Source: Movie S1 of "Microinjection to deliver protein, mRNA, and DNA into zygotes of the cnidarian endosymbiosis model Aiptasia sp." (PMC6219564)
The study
The authors set up in vitro fertilization and microinjection for the small sea anemone Aiptasia, a laboratory model for coral-algal symbiosis. They also develop ways to image its larvae, which take up algae from the surrounding water, alive rather than fixed.

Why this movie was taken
It is part of the test of a live-imaging mount. A larva was kept with Symbiodinium strain SSB01 (100,000 algal cells/ml) for 2 days, embedded in low-melt agarose to restrict movement, and filmed at 4 days post-fertilization. Single panel: the grey image is DIC (transmitted light); the overlaid colour is natural algal autofluorescence (TexasRed filter set), in false colour with a 5-ramps lookup table, so colours stand for signal intensity, not different markers. The legend mentions no injection for this larva, although the main text cites the movie when describing mRNA-injected larvae. Frame interval and total duration are not given. The legend gives the scale bar as 100 µm, but this looks too large beside the reported mean zygote diameter of 86 µm; treat it with caution.

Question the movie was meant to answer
How do a living larva embedded in agarose and the algal signal in it behave over time?

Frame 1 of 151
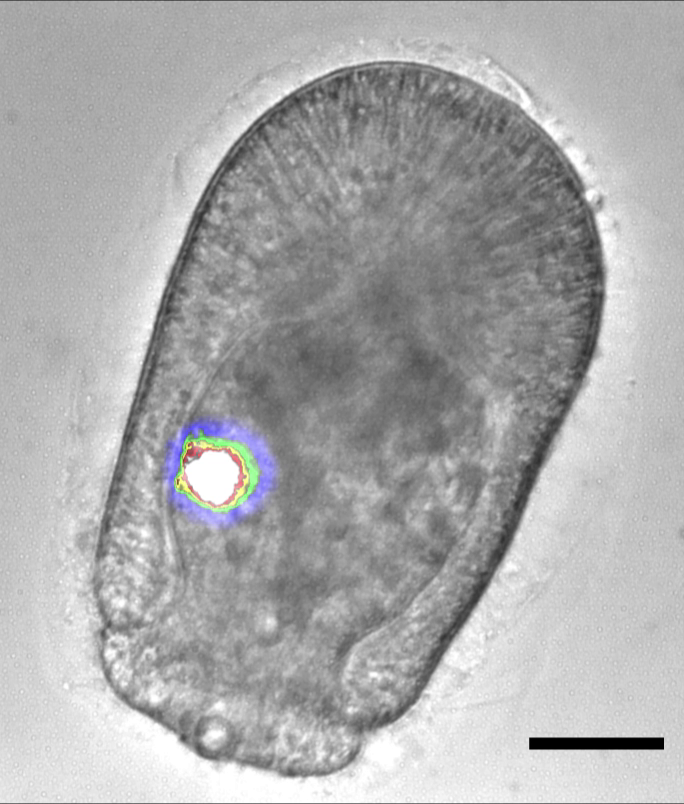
This is a planula larva of Aiptasia, a two-layered swimmer that must acquire its algae from the water. Tall, radially aligned ectodermal cells thicken the rounded, presumably aboral end, and thinner ectoderm runs down the flanks to the blunt, presumably oral end, where one wall bulges inward as if bordering the mouth and pharynx. A fine line beneath the ectoderm probably marks the mesoglea, with granular endoderm and the gastric cavity inside it. In larvae of this species, algae enter through the mouth, and endodermal cells phagocytose some and keep them in symbiosome vacuoles, where algal photosynthate can feed the host.

After two days with SSB01, this larva holds one strong focus of algal autofluorescence, chiefly from chlorophyll, just inside one flank. That position fits an alga within the endoderm, but one image cannot exclude an alga lying against it in the cavity. The saturated core and spreading glare hide the alga's true outline, so one cell or a tight cluster is possible.

The larva's outline and tissue layers are intact. Fine fringes around the ectoderm are probably cilia, which normally drive swimming. The movie tests whether the agarose-held larva still moves and deforms, and whether the alga stays with its tissue.

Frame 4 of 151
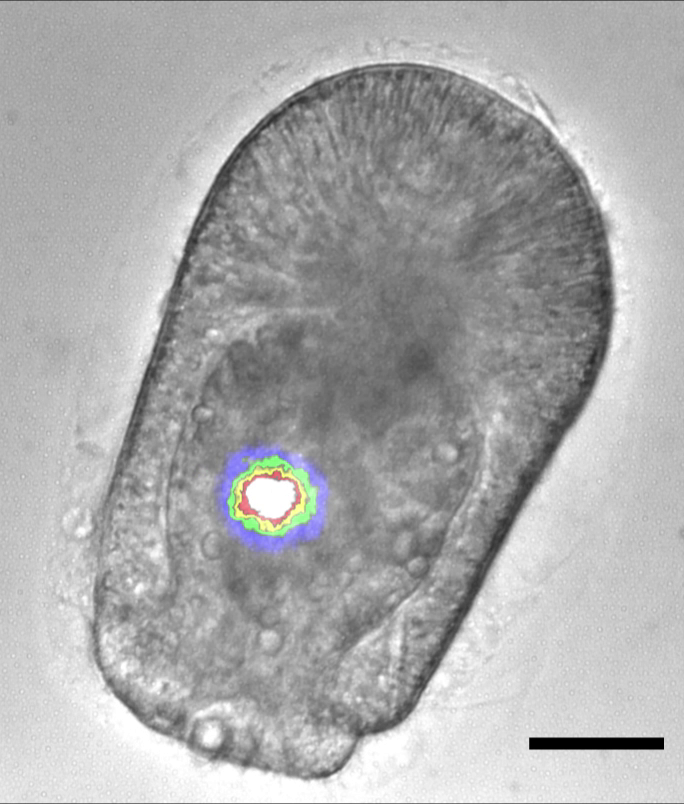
The embedded larva is probably turning slowly about its long axis, carrying its alga with it. The autofluorescent focus shifts steadily from beside the mesoglea-like line toward the midline, moving mostly across the body, while the overall shape stays nearly constant. Over the same frames, different parts of the interior come into view: rounded vesicles or granules appear along the endoderm, the ectodermal striations change, a small notch on the oral flank smooths out, and the inward bulge there looks less sharply bounded. Beating cilia normally rotate a swimming planula, so agarose may block its forward travel while still letting it turn in place.

The persistence of the notch on the opposite side of the oral end argues for only a modest turn. An alga drifting in the gastric cavity, or endoderm deforming around it, could also explain the shift, so its tissue location remains open. The saturated core shrinks slightly, which may mean the alga is leaving focus rather than losing chlorophyll.

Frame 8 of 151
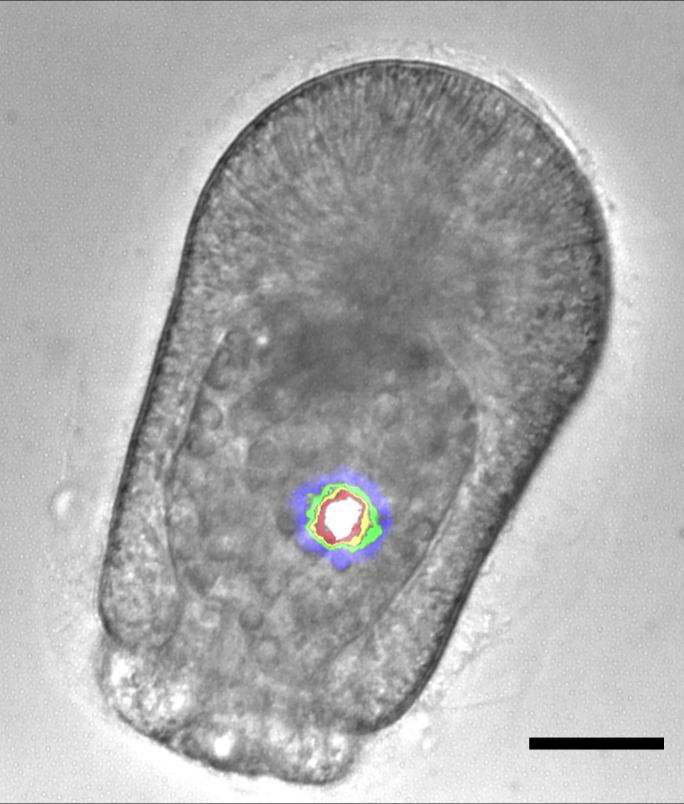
The larva most likely keeps turning in the agarose, and its alga has now crossed to the other side of the midline. The alga advances in near-equal steps while the body stays in place. At the oral end, a cleft opens between the flank and the terminal lobe on the side the alga left, while the opposing notch becomes shallower. An asymmetric oral rim rotating through the focal plane would produce that exchange, although a local bend or contraction around the mouth could contribute.

Not everything inside travels with the alga. Small vesicles toward the oral end hardly shift, and the alga closes on another vesicle until its glare overlaps it. In a turning body, structures near the axis move little sideways while those above or below it sweep across, so this fits rotation if the alga lies off-axis. It would equally fit an alga drifting in the gastric cavity, so uptake into endoderm remains unproven. The signal stays a single compact focus, with no visible sign of the alga dispersing or being expelled.

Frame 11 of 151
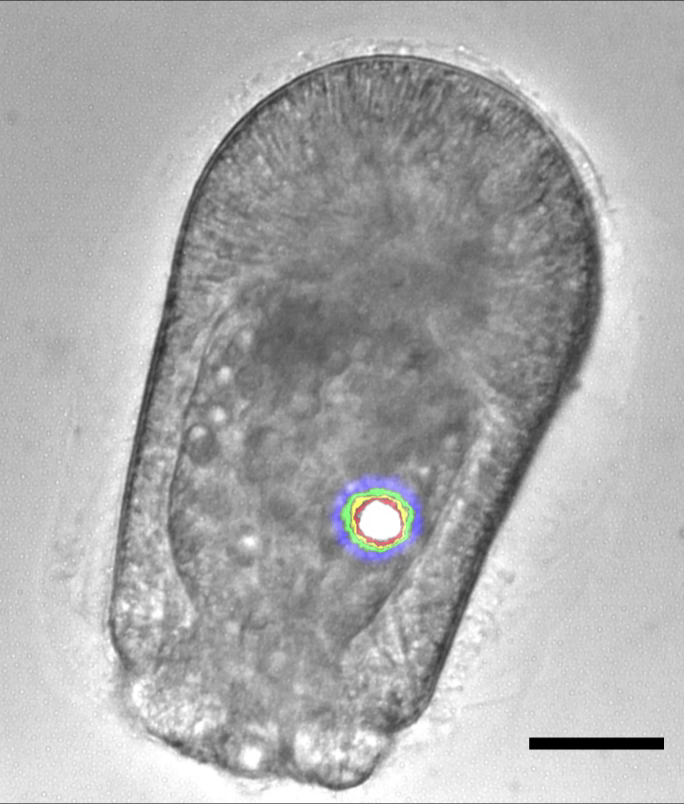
The larva is probably still turning about its long axis, now bringing its alga toward the endoderm of the flank opposite where it began. The alga again advances in near-equal steps, and its saturated core grows slightly and becomes rounder, so the earlier shrinkage was probably a change of focus rather than lost chlorophyll. An alga carried around the axis would leave the focal plane near the midline and return to it near the far flank, as seen here. If so, the cumulative turn is larger than the "modest" one I first inferred.

The endoderm on the flank the alga left now shows sharper vesicles, as if different cells are entering focus, while a small round vesicle near the oral end again barely moves. The larva also pivots by a few degrees, its two ends swinging in opposite directions, so the agarose holds it in place without fully immobilizing it. The terminal lobe stays set back from the starting flank, and a second, narrow cleft opens in the oral face beside a bright round body, as if the lips of the mouth were folding or turning into view. Drift of the alga within the gastric cavity remains possible.

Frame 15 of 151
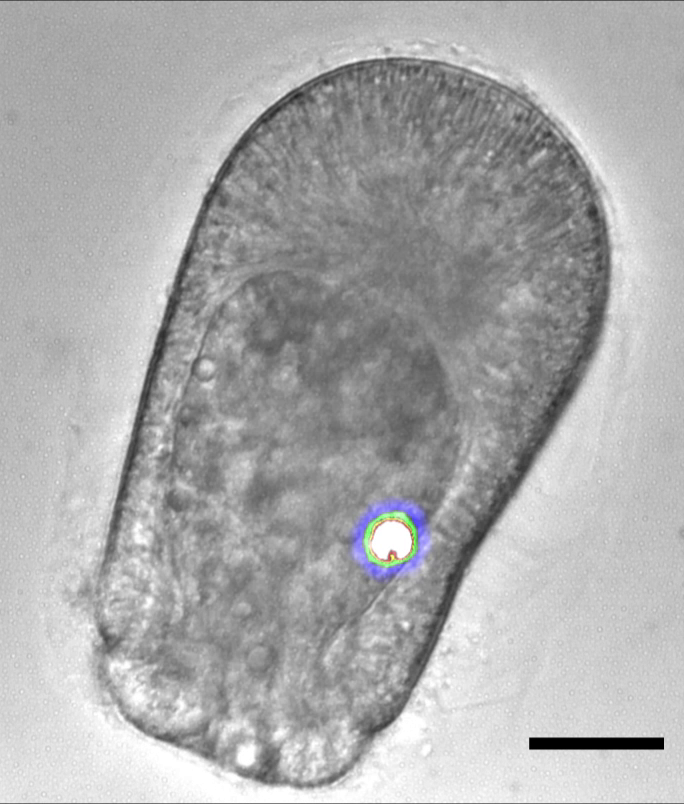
The larva has carried its alga almost to the mesoglea-like line of the far flank, the side opposite its starting place. This fits an alga held in or against the endoderm of a turning body, and the focus stays just inside the line rather than entering the ectoderm. The alga's sideways movement stalls by the later frames, yet its gap to the flank keeps closing because the larva pivots back the way it came, by about four degrees, and the oral part of the flank swings inward toward it. The waist on that side also becomes more concave, through bending or rotation of an asymmetric body.

New endodermal vesicles appear beneath the opposite flank, the bright vesicle near the oral end fades, and the tissue boundary becomes a continuous arch over the aboral endoderm, so a different section is probably in focus. Drift across the cavity to its wall could also place the alga here.

A small, dim notch deepens in the oral-facing edge of the alga's bright core, perhaps a gap between chloroplast lobes or between clustered cells turning into view. The overall signal remains compact, without evident chlorophyll loss.

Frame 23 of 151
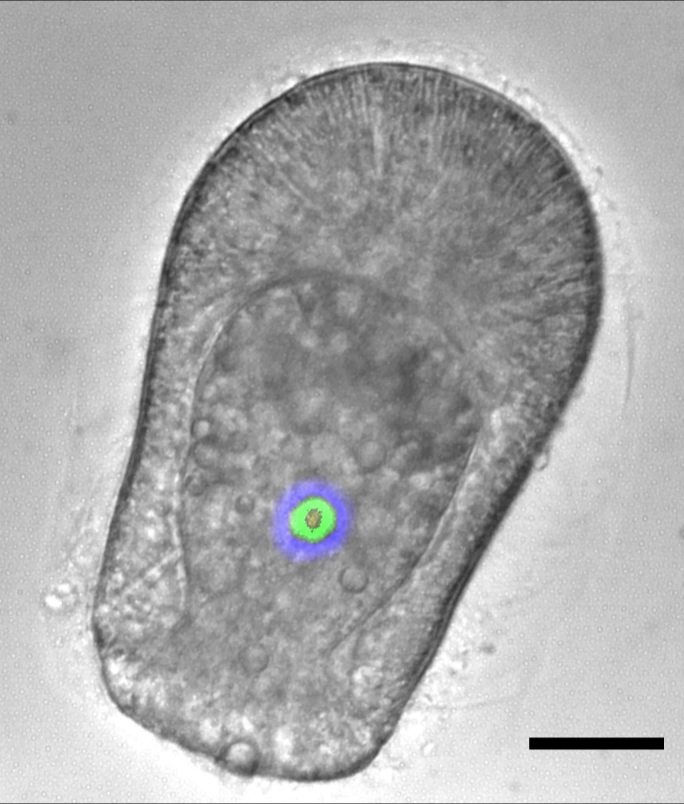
The larva has probably carried its alga around the edge of a full-body turn and is now sweeping it back across on the body's other face. The alga lingers beside the far flank, then pulls away with growing steps before settling to a near-even pace, as expected for an off-axis object on a rotating body. A vesicle it overtakes inches the opposite way, suggesting that the two lie at different depths on either side of the axis.

The autofluorescent core falls out of saturation while its outer halo stays as broad, so the alga is probably leaving focus rather than losing chlorophyll; bleaching could contribute. It dims far more than on its first crossing, which argues against the larva simply turning back.

New endodermal vesicles appear, the oral cleft smooths into a continuous rim, and the opposite flank becomes concave, all consistent with a new section through an asymmetric body. This strengthens the case for co-rotation with the endoderm, although rotating cavity fluid could also carry a free alga.

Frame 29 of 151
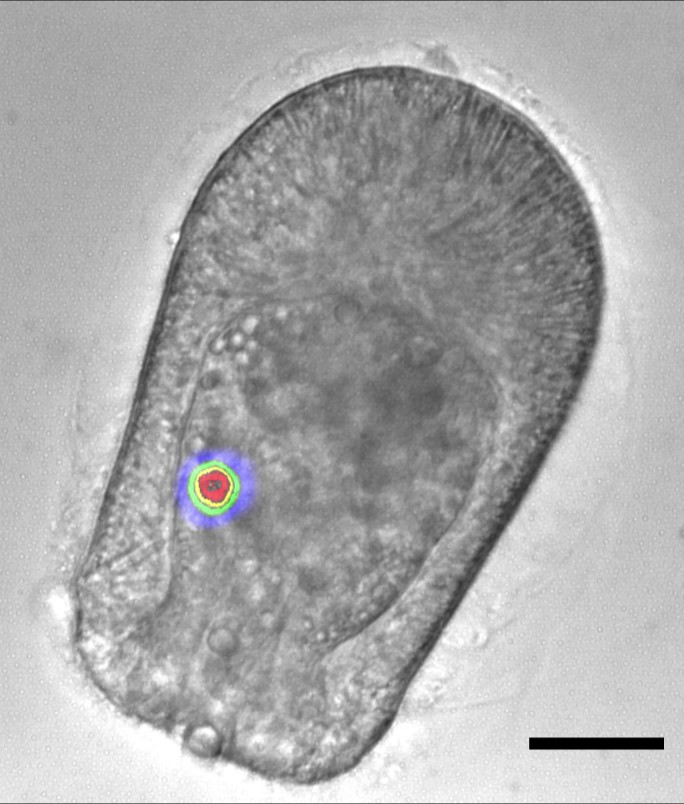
The larva has almost certainly brought its alga nearly full circle, returning it to the endoderm beside the flank where it began. The alga crosses in near-even steps, slowing slightly only as its halo reaches the mesoglea-like line, and it stays inside that boundary.

Its chlorophyll signal hardly changes at first, then recovers strongly near the flank. Bleaching or pigment loss therefore cannot be the main cause of the earlier dimming; the alga's depth swings in and out of focus as the body turns. Dark specks at the core's centre appear as each new intensity band begins and are probably steps in the false-colour scale. The edge notch seen beside the far flank is different, since signal there fell through more than one band, so chloroplast lobes or clustered cells remain possible for it.

A cluster of small endodermal vesicles comes into focus on the same side, toward the aboral end, fitting a new section. The larva's oral end also swings toward this flank in the later frames. Repeated return to the endodermal edge supports an alga lodged in or against the wall, but does not prove phagocytosis.

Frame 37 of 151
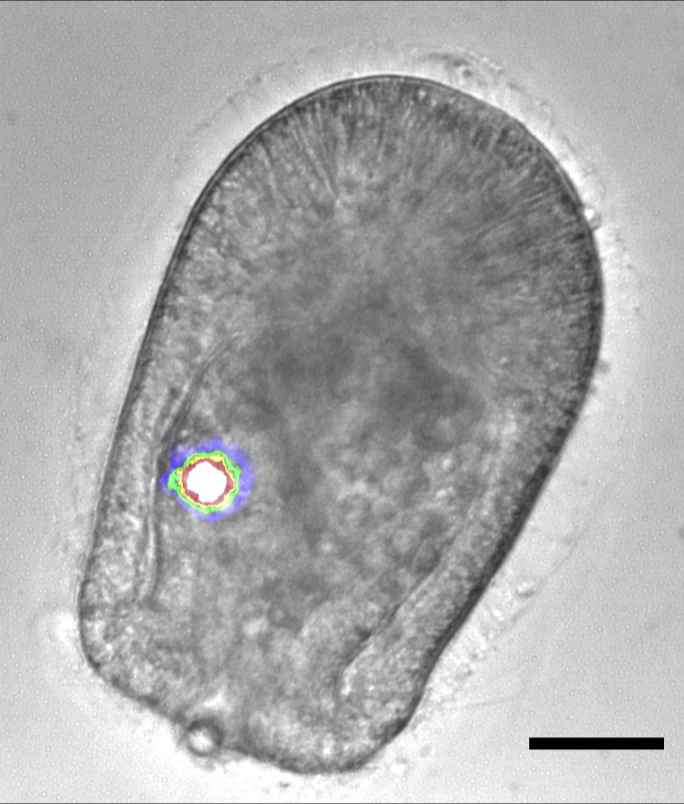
The larva has now completed about one full turn and is starting another, still carrying its alga around the long axis. The alga slows as it nears the starting flank, hovers just inside the mesoglea-like line, then heads back toward the midline. This repeats its behaviour at the opposite flank, as expected for an object fixed off-axis in a rotating body.

The larva also begins to shorten and to broaden in its oral half, which looks like a slow muscular contraction or settling in the agarose, since a turn alone should not change its length.

The alga's autofluorescent core saturates again and enlarges while the halo first tightens, so the alga is coming into sharper focus. An oral-facing notch opens and fills in the core here, as at the far flank. Yet both core and halo are clearly smaller than at the same position when the movie began, so some chlorophyll signal has probably been lost to bleaching over the turn, although a slow focus drift could contribute. Small projections then appear on the halo's edge; scatter from neighbouring endoderm could produce them, and they do not establish division.

The aboral vesicle cluster and the arch over the endoderm fade from view. On the opposite flank, the tissue layer ends in a rounded fold near the oral end, probably where ectoderm turns inward toward the pharynx. The repeated path favours attachment or uptake over free drift, but cannot separate those two.

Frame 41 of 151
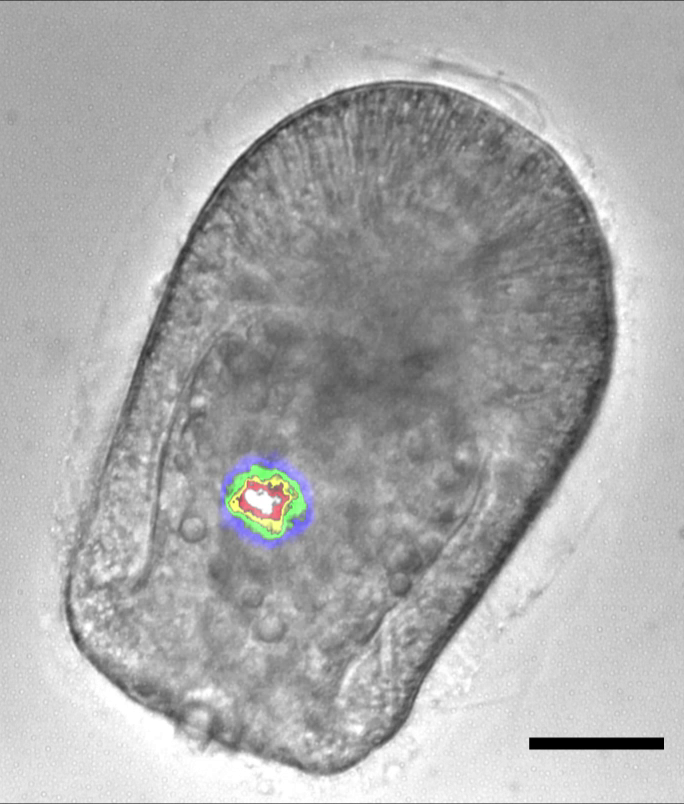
The larva has begun a second turn, carrying its alga away from the starting flank toward the midline in uneven but one-way steps. A round endodermal vesicle beside the alga drifts the opposite way, toward that flank, by more than the body's slight pivot explains. Another near the oral end sharpens but barely moves. Such opposed motion fits structures at different depths around one axis, and is hard to explain by a single bulk flow carrying everything across the cavity.

The larva keeps shortening and widening orally. The alga's saturated core shrinks and becomes ragged while its halo broadens, which fits defocus and tissue scatter. Both are smaller than on the first crossing, so bleaching has probably been added to the depth effect.

The mesoglea-like line and a row of endodermal vesicles reappear, arching over the endoderm toward the aboral end. Long fine filaments now lie along the aboral surface; they may be apical-tuft cilia, which sea anemone planulae commonly carry at the aboral pole [PMC10781443], and this would support my orientation. Whether the alga is inside a host cell remains unresolved.

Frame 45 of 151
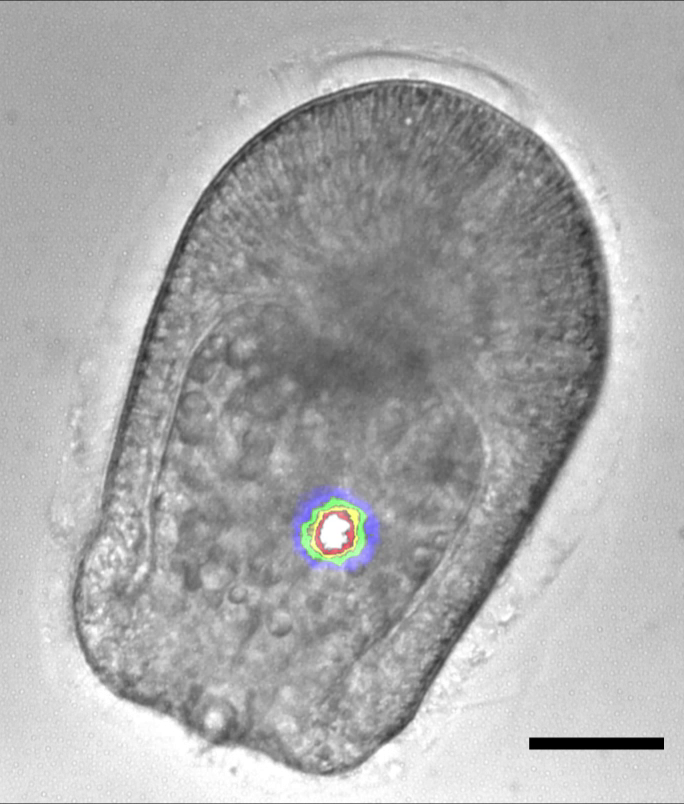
The larva continues its second turn, and its alga has just crossed the midline in near-even steps after a slower first one. The body has become visibly shorter and its oral half broader than at this phase of the first turn. A shallow step shows in the oral rim beside the round body, and the rounded fold on the opposite side fades. The deep clefts that set off a terminal lobe at this phase of the first turn do not return, so that lobe was probably shaped by local contraction around the mouth and has since relaxed into a broad rim, rather than being a fixed asymmetry turning through focus.

The small vesicle near the oral end drifts steadily against the alga, while its larger neighbour barely moves, so they probably lie at different depths around the axis. The vesicle near the starting flank instead stalls and fades, as an object rounding the body's edge would.

The alga's saturated core shrinks further, then recovers as a compact spot, again fitting a depth swing. Endodermal vesicles sharpen along the starting flank. The alga evidently moves with the body, but a symbiosome around it remains unshown.

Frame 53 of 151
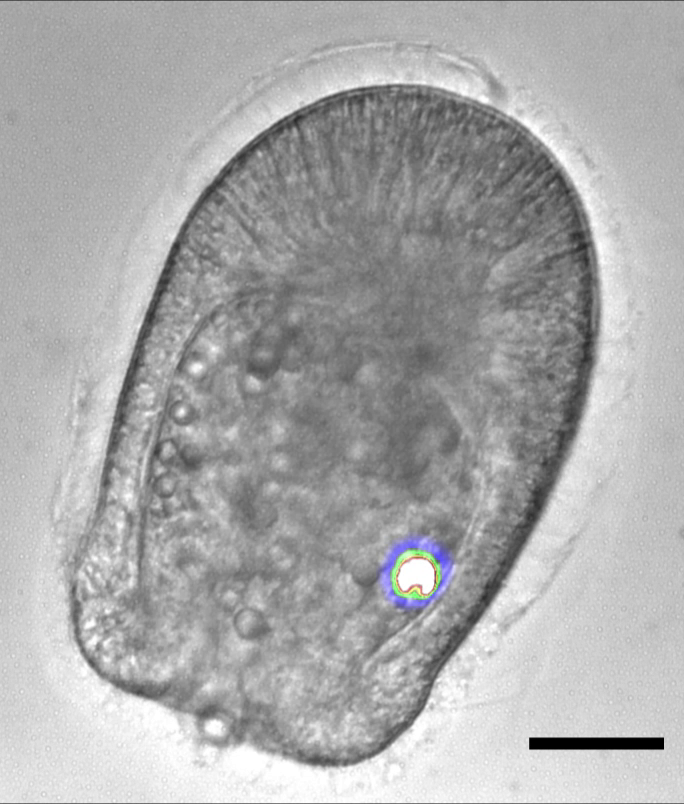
The larva has turned through another quarter or so, bringing its alga back to the far flank for a second time. The alga's steps shorten steadily until it almost stops just inside the mesoglea-like line, as expected when an off-axis object rounds the edge of a rotating body. Its saturated core grows and fills out on the way, so the chlorophyll signal again recovers as the alga nears the focal plane, though to a smaller core and halo than at its first arrival.

A notch reappears in the core's oral-facing edge here, as it did at this flank on the first turn, and signal falls through several intensity bands within it. A gap between chloroplast lobes, or shading by host tissue, is likelier than a false-colour step.

The larger vesicle near the oral end now drifts against the alga, and new endodermal vesicles sharpen along the starting flank. The far flank's waist also becomes concave again, while the larva stays shorter and broader than before. The alga's repeated return to a similar spot on the wall favours stable lodging there, though not necessarily inside a host cell.

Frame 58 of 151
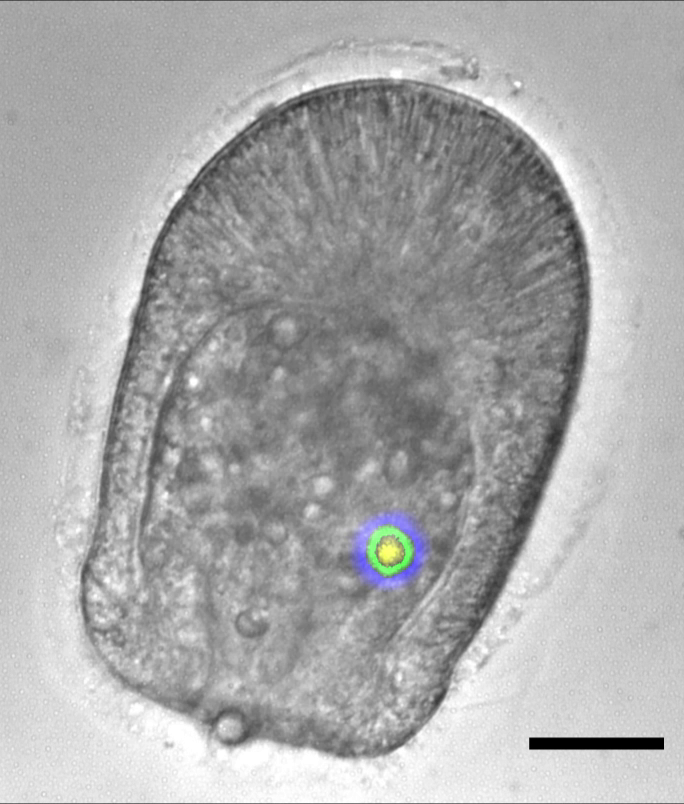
The larva has probably carried its alga around the far edge for the second time and is starting to bring it back along the body's other face. The alga hesitates beside the mesoglea-like line, then heads toward the midline even though the oral end pivots the other way, so the pivot cannot explain its path.

Its autofluorescent core drops steadily through the intensity bands while the halo broadens. This repeats the deep dimming of the first turn at the same phase, so the alga is more likely leaving focus than losing chlorophyll. The edge notch disappears as the signal weakens; central specks come and go at band changes, so those are probably display steps.

The row of endodermal vesicles along the starting flank fades, the arch over the aboral endoderm sharpens, and the starting flank becomes concave near the oral end. Faint lines running inward from the oral end may be pharyngeal walls entering focus. Repetition strengthens the case for lodging in or on the endoderm, but phagocytosis remains unproven.

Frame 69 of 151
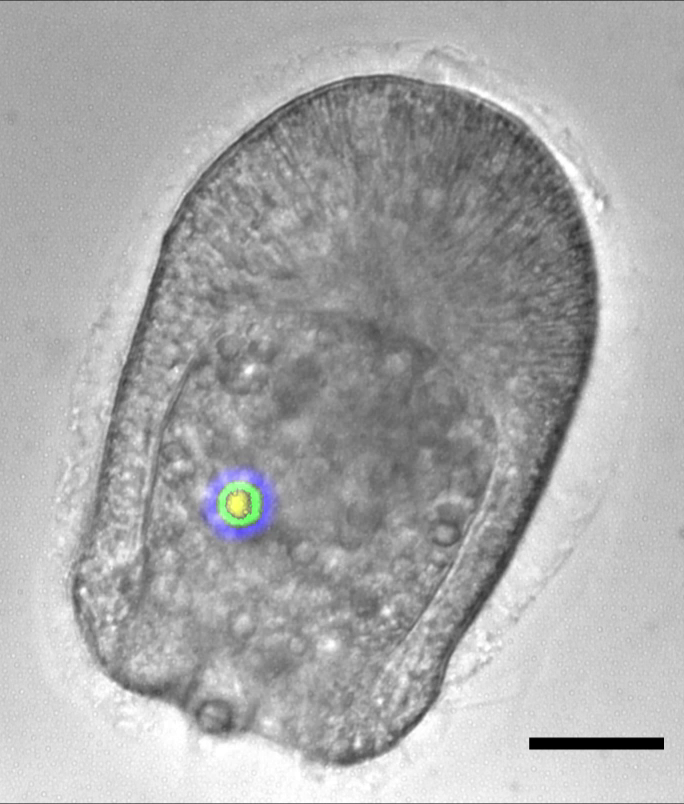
The larva is nearing the end of its second turn, carrying its alga across the midline on the body's other face and back toward the starting flank. The alga leaves the far side slowly, speeds up, then crosses at a near-even pace. A comparable phase comes round after about 42 frames, so the ciliary drive that presumably turns the larva still works in agarose. The body also pivots several degrees and back.

The chlorophyll signal bottoms out near the midline and recovers to about its strength at the start of the interval. That reversal supports depth as the main cause of the dimming, but the low point is deeper and longer than on the first turn, so gradual bleaching is probably added to it.

The vesicle cluster toward the aboral end of the starting flank reappears just as the alga approaches, as it did on the first turn. The alga has therefore roughly kept its place relative to endodermal landmarks, which favours stable lodging but cannot show a symbiosome.

A late indentation forms around the round body that has sat at the oral end since the movie began, perhaps the mouth rim turning into view or a local contraction. The body stays there without visible algal autofluorescence, so it is probably not a healthy alga.

